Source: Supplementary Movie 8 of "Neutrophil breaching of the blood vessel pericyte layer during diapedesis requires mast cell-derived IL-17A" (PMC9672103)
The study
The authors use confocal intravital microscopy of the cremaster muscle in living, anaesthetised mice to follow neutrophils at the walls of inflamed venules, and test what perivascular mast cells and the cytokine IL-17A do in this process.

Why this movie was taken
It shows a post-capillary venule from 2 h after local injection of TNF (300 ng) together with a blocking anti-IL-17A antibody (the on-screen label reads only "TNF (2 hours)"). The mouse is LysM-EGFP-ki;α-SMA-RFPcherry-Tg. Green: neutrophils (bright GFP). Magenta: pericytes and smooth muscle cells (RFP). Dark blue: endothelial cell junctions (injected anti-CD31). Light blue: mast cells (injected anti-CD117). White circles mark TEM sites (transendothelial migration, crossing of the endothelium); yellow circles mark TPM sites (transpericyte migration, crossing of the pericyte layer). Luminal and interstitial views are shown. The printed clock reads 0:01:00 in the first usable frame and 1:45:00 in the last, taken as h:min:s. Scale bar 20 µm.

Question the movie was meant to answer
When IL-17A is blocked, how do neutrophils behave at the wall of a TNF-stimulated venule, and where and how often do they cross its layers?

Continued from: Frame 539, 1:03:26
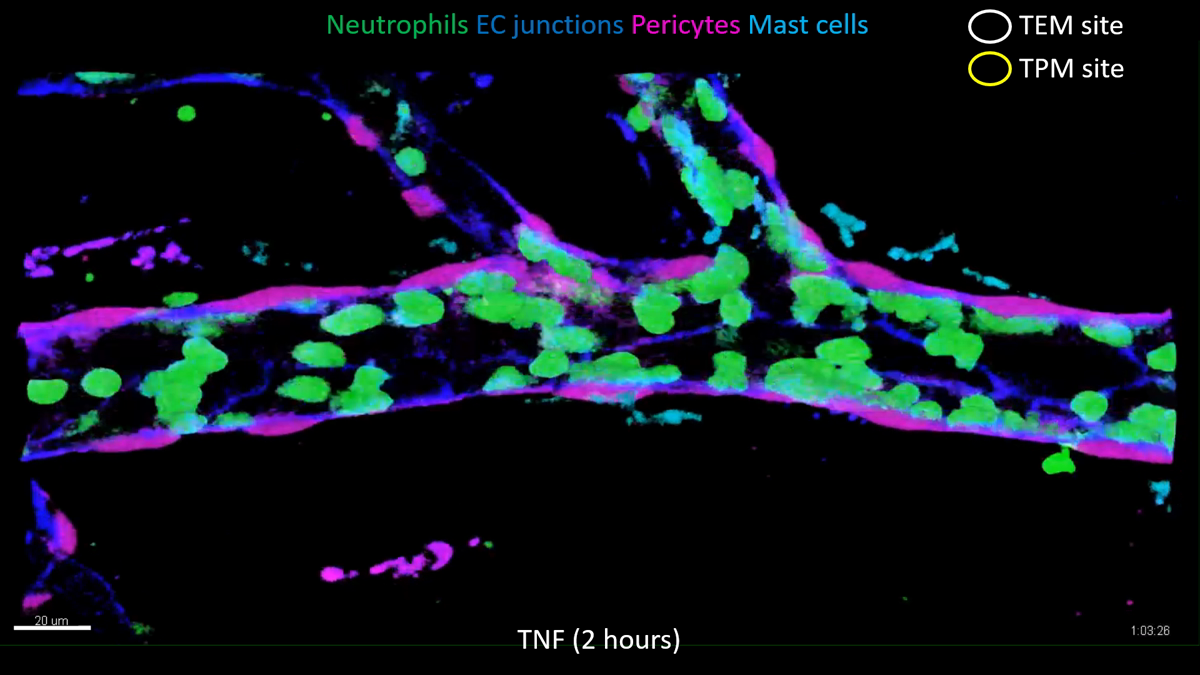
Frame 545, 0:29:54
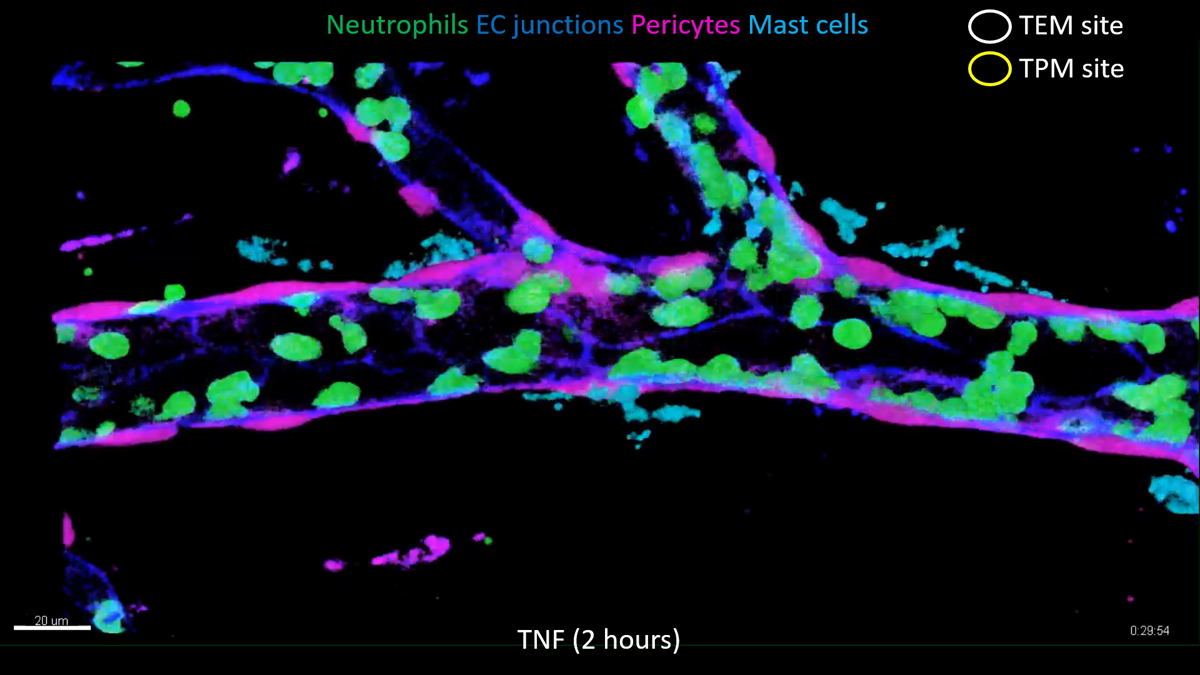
The clock keeps rewinding, through 0:46:40 to 0:29:54, so the apparent thinning is the venule's loading phase in reverse. In true order, neutrophils fill the left half and centre of the main vessel, while the upper-left branch holds a cluster, then a file along its pericyte side, then one cell. This fits continued capture with rapid local turnover.

The lower-wall exit site is empty at 0:29:54 and 0:46:40, placing that emergence later. The GFP-positive body on the upper-left outer wall is already present at 0:29:54, rounded beside a flattened GFP-positive profile within the wall, and lies flatter by 1:03:26. This looks like one neutrophil passing slowly through a pericyte gap. The body outside the upper part of the right-hand branch is present throughout, so pericyte crossing began well before the lower-wall cell emerged.

CD117-positive areas are larger at 0:29:54 than at 1:03:26, so the labelled mast cell area declines over time. Focus drift or label fading could explain this, so it does not demonstrate degranulation.

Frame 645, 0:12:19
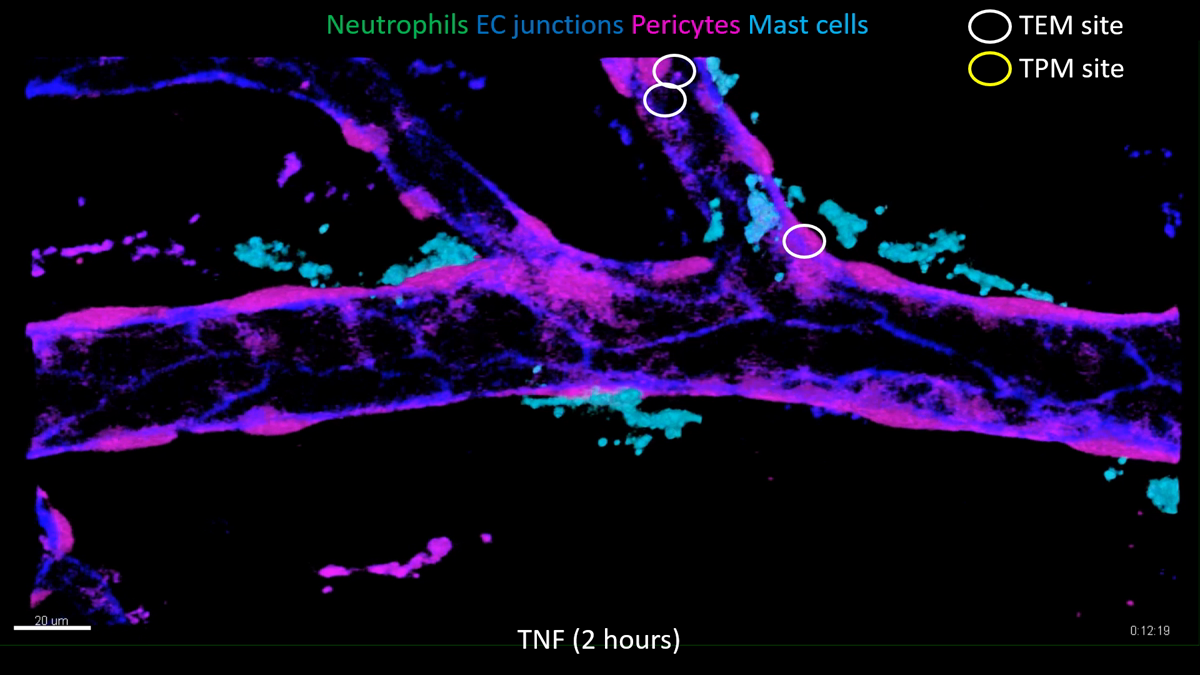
The authors' annotation now places neutrophil crossing of the endothelium at three TEM sites, all in the right-hand branch: two lie about 8 µm apart higher up, and one sits where the branch meets the main vessel. At clock 0:02:58 GFP-positive neutrophils cluster at the upper pair, and a small rounded one at the junction site spreads into a flat band along the wall by 0:06:34, as a cell entering beneath the endothelium would. Beside the upper pair, part of the GFP bulges outside the branch wall next to a pericyte from about 0:02:58 to 0:06:34, so pericyte breaching may already be starting there. By 0:07:17 none is displayed, but this replay restarts at 0:01:00 with most neutrophils removed from view, so the venule has not emptied: rounded patches remaining in the RFP channel exactly where cells faded probably reflect their bleed-through.

The paired sites suggest locally permissive endothelium, perhaps loosened junctions, although the breach itself is not resolved. All three lie within roughly 15 µm of CD117-positive mast cells in projection, but mast cells also flank stretches without sites. The full view shows the bulging body still in place after it vanishes here. No TPM site is circled yet.

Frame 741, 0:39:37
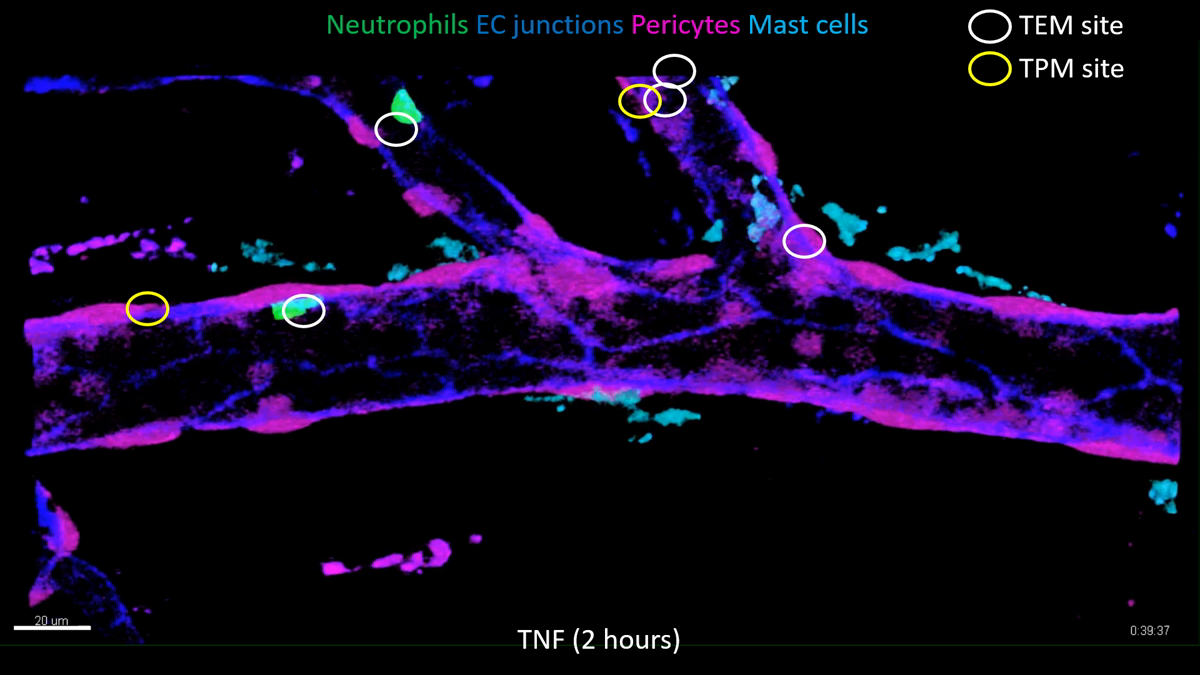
Neutrophils now cross the pericyte layer at marked places, and the endothelium is breached at new ones. On the main vessel's upper-left wall, one lies flattened among the pericytes at clock 0:20:56. A small tip emerges by about 0:23, a TPM site is fully marked there by 0:25:58, and by 0:30:16 a rounded GFP-positive body bulges outside beside the flattened part. Both persist at 0:37:27, so passage is slow, probably because the cell is squeezing through a tight gap with its rear still held.

About 40 µm away, at a new TEM site, another neutrophil spans wall and lumen from about 0:28, then flattens along the inner face of the pericytes by 0:37–0:40. This fits TEM taking roughly ten minutes and passing into the subendothelial space. It arrived after the first cell was already in the wall, so the two sites mark different cells.

The second TPM site, in the right-hand branch, lies only about 7 µm from a TEM site. A GFP-positive body occupies it from about 0:25 to 0:37, and at 0:36:44 more neutrophils cover the paired TEM sites beside it, so this entry may serve several cells. A fifth TEM site is marked in the upper-left branch. With IL-17A blocked, both layers remain passable; a relative delay needs the control.

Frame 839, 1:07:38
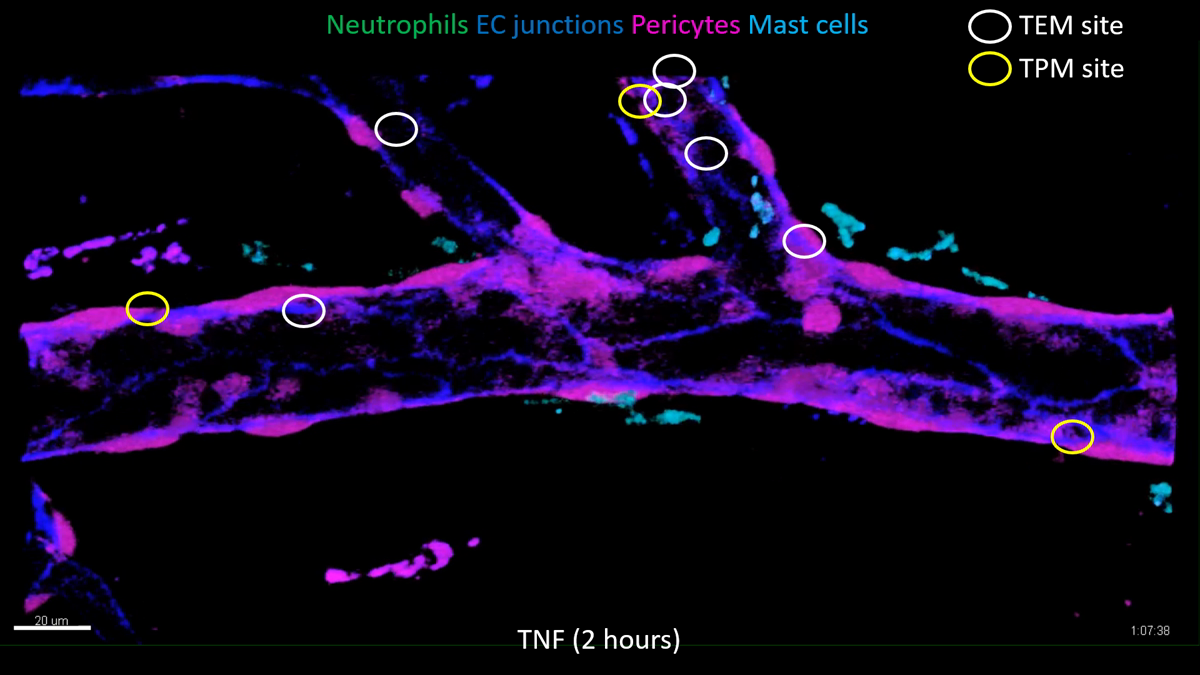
Two further crossings follow a quiet stretch, one through the endothelium and one through the pericyte layer. The pericyte crossing, at the lower-wall pericyte edge, is followed almost from start to finish. At about clock 0:59 the neutrophil is spread within the wall with a short tip outside; the outside part swells at 1:01:10, and by 1:02:36 the cell body hangs from the gap on a narrow neck. Soon afterwards GFP clears from the wall, and the cell extends a lobe on a thin stalk along the outer face. Most of the body thus passes in about four minutes. No marked TEM site lies within about 80 µm, so that cell probably breached the endothelium elsewhere, unseen or before imaging. Its absence at 1:07:38 reflects selective display: the full view showed it at 1:06:27 and 1:09:46.

The new TEM site is partway down the right-hand branch, about 17 µm from the earlier pair. A neutrophil covers it at 1:02:36 and by about 1:03:20 is stretched along the branch just below it. It may be extending beneath the endothelium after entry, though its layer is not resolved. That branch now holds four of six TEM sites, consistent with locally permissive endothelium or heavier neutrophil supply.

Three TPM sites against six TEM sites hints that some cells linger between layers, but whether IL-17A blockade causes this needs the control.

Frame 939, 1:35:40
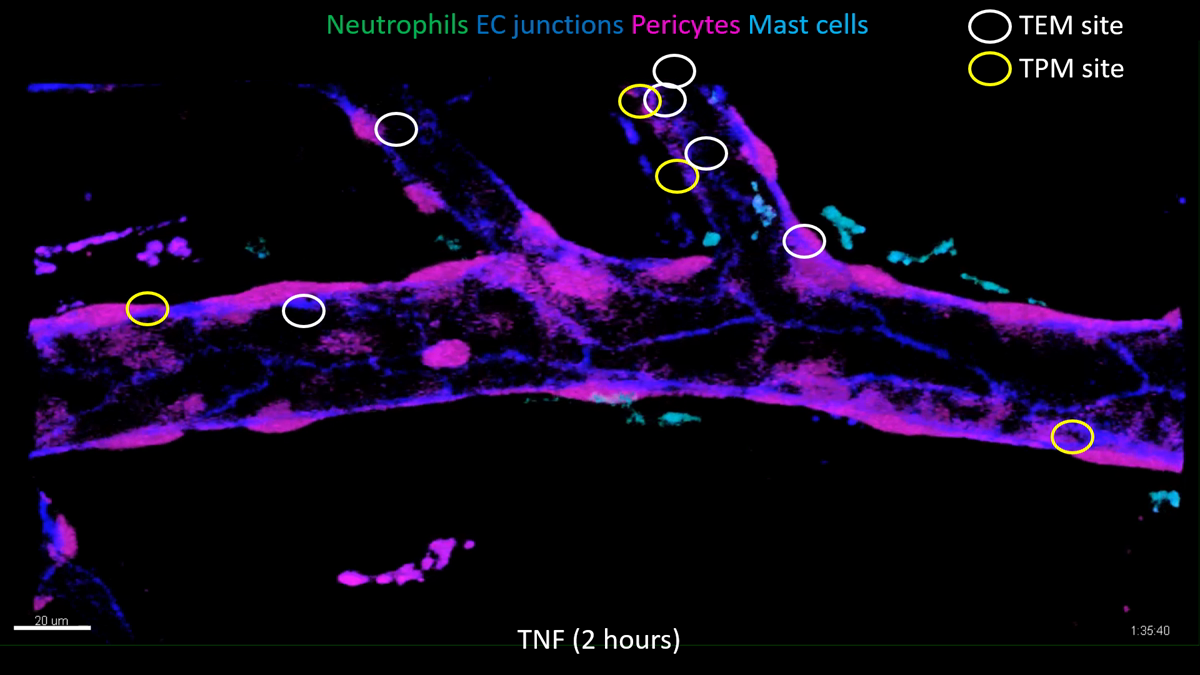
A neutrophil that has passed the pericyte layer partway down the right-hand branch is now marked, bringing the total to four TPM sites against six TEM sites. A compact GFP-positive body, roughly 8–10 µm long, occupies the new site from about clock 1:19 to 1:23, sending a short protrusion along the outer face of the wall. The display starts late: in the full view GFP flecks outside this spot from about 1:06 became a distinct body by 1:13, and the body was still outside after 1:30. The crossing was thus gradual, and its end is not a departure into the tissue.

The site lies about 10 µm from the TEM site where a neutrophil was stretched along the branch at about 1:03. If this is the same cell, it passed from endothelium to outer face within roughly ten minutes, but the selective display breaks the track, so the link is a guess.

Both TPM sites in this branch sit close to TEM sites, which fits short subendothelial travel there, unlike the two main-vessel sites. No new TEM site is marked, while CD31 junctions stay broadly continuous, so leakiness need not be widespread. Crossing of both layers continues under IL-17A blockade, and any slowing needs the control.

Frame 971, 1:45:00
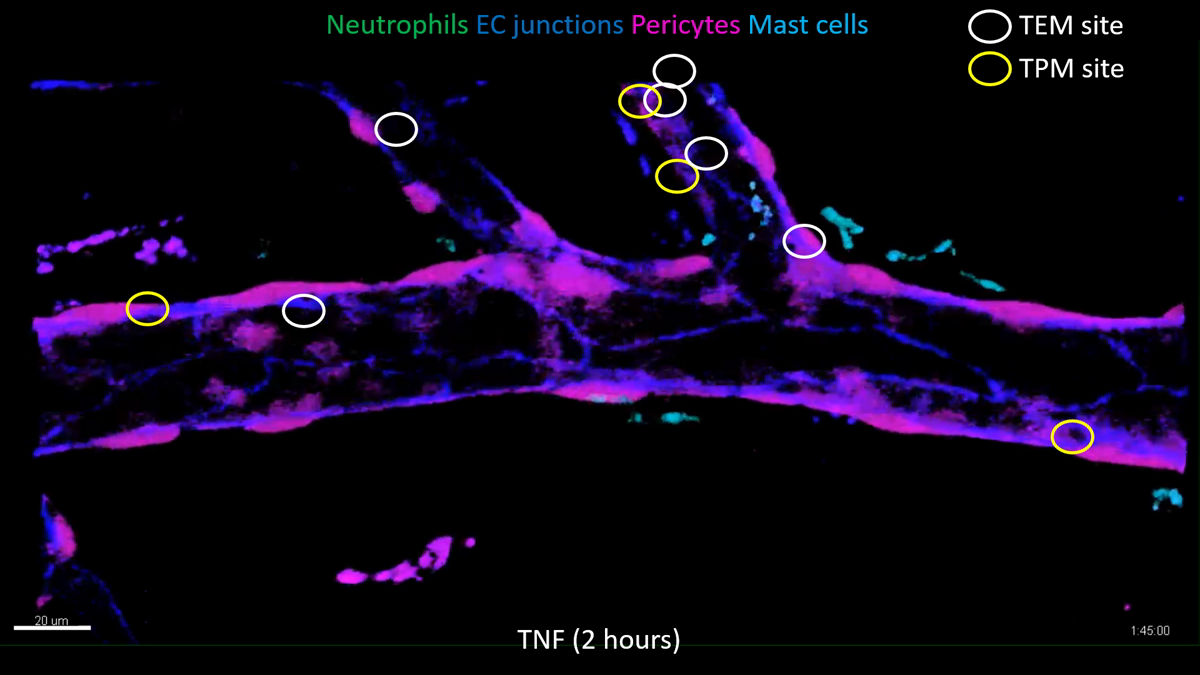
The venule ends the recording with no further marked crossing, leaving six TEM sites and four TPM sites over about 104 minutes. No displayed neutrophil reaches either layer in these last nine minutes, even though cells are still present: rounded patches in the RFP channel, probably bleed-through from hidden neutrophils, shift or vanish between time points. They become sparser toward the right end and centre by 1:45:00, matching the late loss of load in the full view. With crossings this few against that crowd, most cells leaving the segment probably detached or crawled onward.

The final map is uneven. The right-hand branch holds four TEM and two TPM sites, while the other four sites are scattered along the main vessel and upper-left branch. CD31 junctions and the pericyte sheath look broadly intact, so the breaches were local. Whether the gaps closed is unclear: in the full view, GFP-positive bodies still sit just outside both right-branch TPM sites and the upper-left one close to the end.

IL-17A blockade therefore spares recruitment and does not abolish crossing of either layer. The lasting attachment of exited cells suggests that final release may be slow, but whether blockade slows it, reduces crossing or stops neutrophils reusing sites cannot be judged without a matched TNF-plus-control-antibody movie.

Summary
TNF-inflamed venular endothelium captures neutrophils from blood. Some then breach the endothelium (TEM), move beneath it and exit between pericytes (TPM). Here, neutrophils already held at the wall at 0:01:00 accumulated until the venule was crowded by about 0:54. Load then fluctuated before dropping by more than a third after about 1:39:36. The tissue outside stayed nearly empty, so most departing cells probably detached or crawled onward.

The annotated replay shows three TEM sites by 0:02:58, five by 0:39:37 and six by 1:07:38. TPM sites are marked from 0:25:58, reaching two by 0:39:37, three by 1:07:38 and four by about 1:19. The full view shows some breaches starting earlier: a body bulged outside the right-hand branch from about 0:02:39. A neutrophil embedded in the upper-left wall from 0:01:00 pushed a tip out at about 0:23, another emerged through the lower wall between about 0:57 and 1:03:08, and a fourth came out midway along the right-hand branch by 1:13. None was seen moving into the tissue.

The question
The movie answers this partly. With IL-17A blocked, neutrophils still adhered in large numbers and exchanged quickly (0:01:00, 1:06:27, 1:43:44). The final map marks six TEM and four TPM sites: four TEM and two TPM in the right-hand branch, the rest scattered along the upper-left branch and main vessel. Crossing of both layers was possible but infrequent relative to the crowd. Neutrophils covered the paired TEM sites at 0:02:58 and again at 0:36:44, so that entry may be reused, but circles do not count cells and I saw no clear procession through one gap. In the study's TNF-only movie of another venule, 11 TEM sites are marked within 20 minutes and whole neutrophils lie in the tissue. That fits reduced crossing here, but the venules differ and no control antibody was given, so the effect of blockade needs matched movies and more venules.

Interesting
First, neutrophils that breached the pericyte layer stayed beside their gaps: bodies persisted outside the upper right-hand branch for about 100 minutes, the upper-left wall for about 80, and mid-branch for about 30. The cell entering at the upper-left TEM site at about 0:28–0:37 is still beneath the endothelium at 1:45:00 in a companion movie of this venule. IL-17A may help cells complete or leave the pericyte crossing; rear retention or weak tissue chemokine are alternatives. The persistence is clear, though cells could be replaced in place; the cause is unknown. Tracking photoactivated neutrophils with control antibody would test it.

Second, CD117-positive mast cell area falls by about 90% from 0:01:00 to 1:45:00 in the neutrophil-free replay. CD31-labelled area also falls, by about a third, and CD117 area declines in the TNF-only movie, so bleaching or antibody loss is likelier than degranulation or an effect of the blockade. A granule dye such as avidin would separate these.

Third, GFP lingered around one upper-left-branch pericyte from 1:19:43 to 1:43:44. Its apparent move to the vessel side near 1:30 coincides with a depth shift, so reversal is not shown. A neutrophil may be probing the sheath without finding a gap; successive cells are also possible, so confidence is low. Faster, high-resolution imaging with a basement-membrane label could decide.

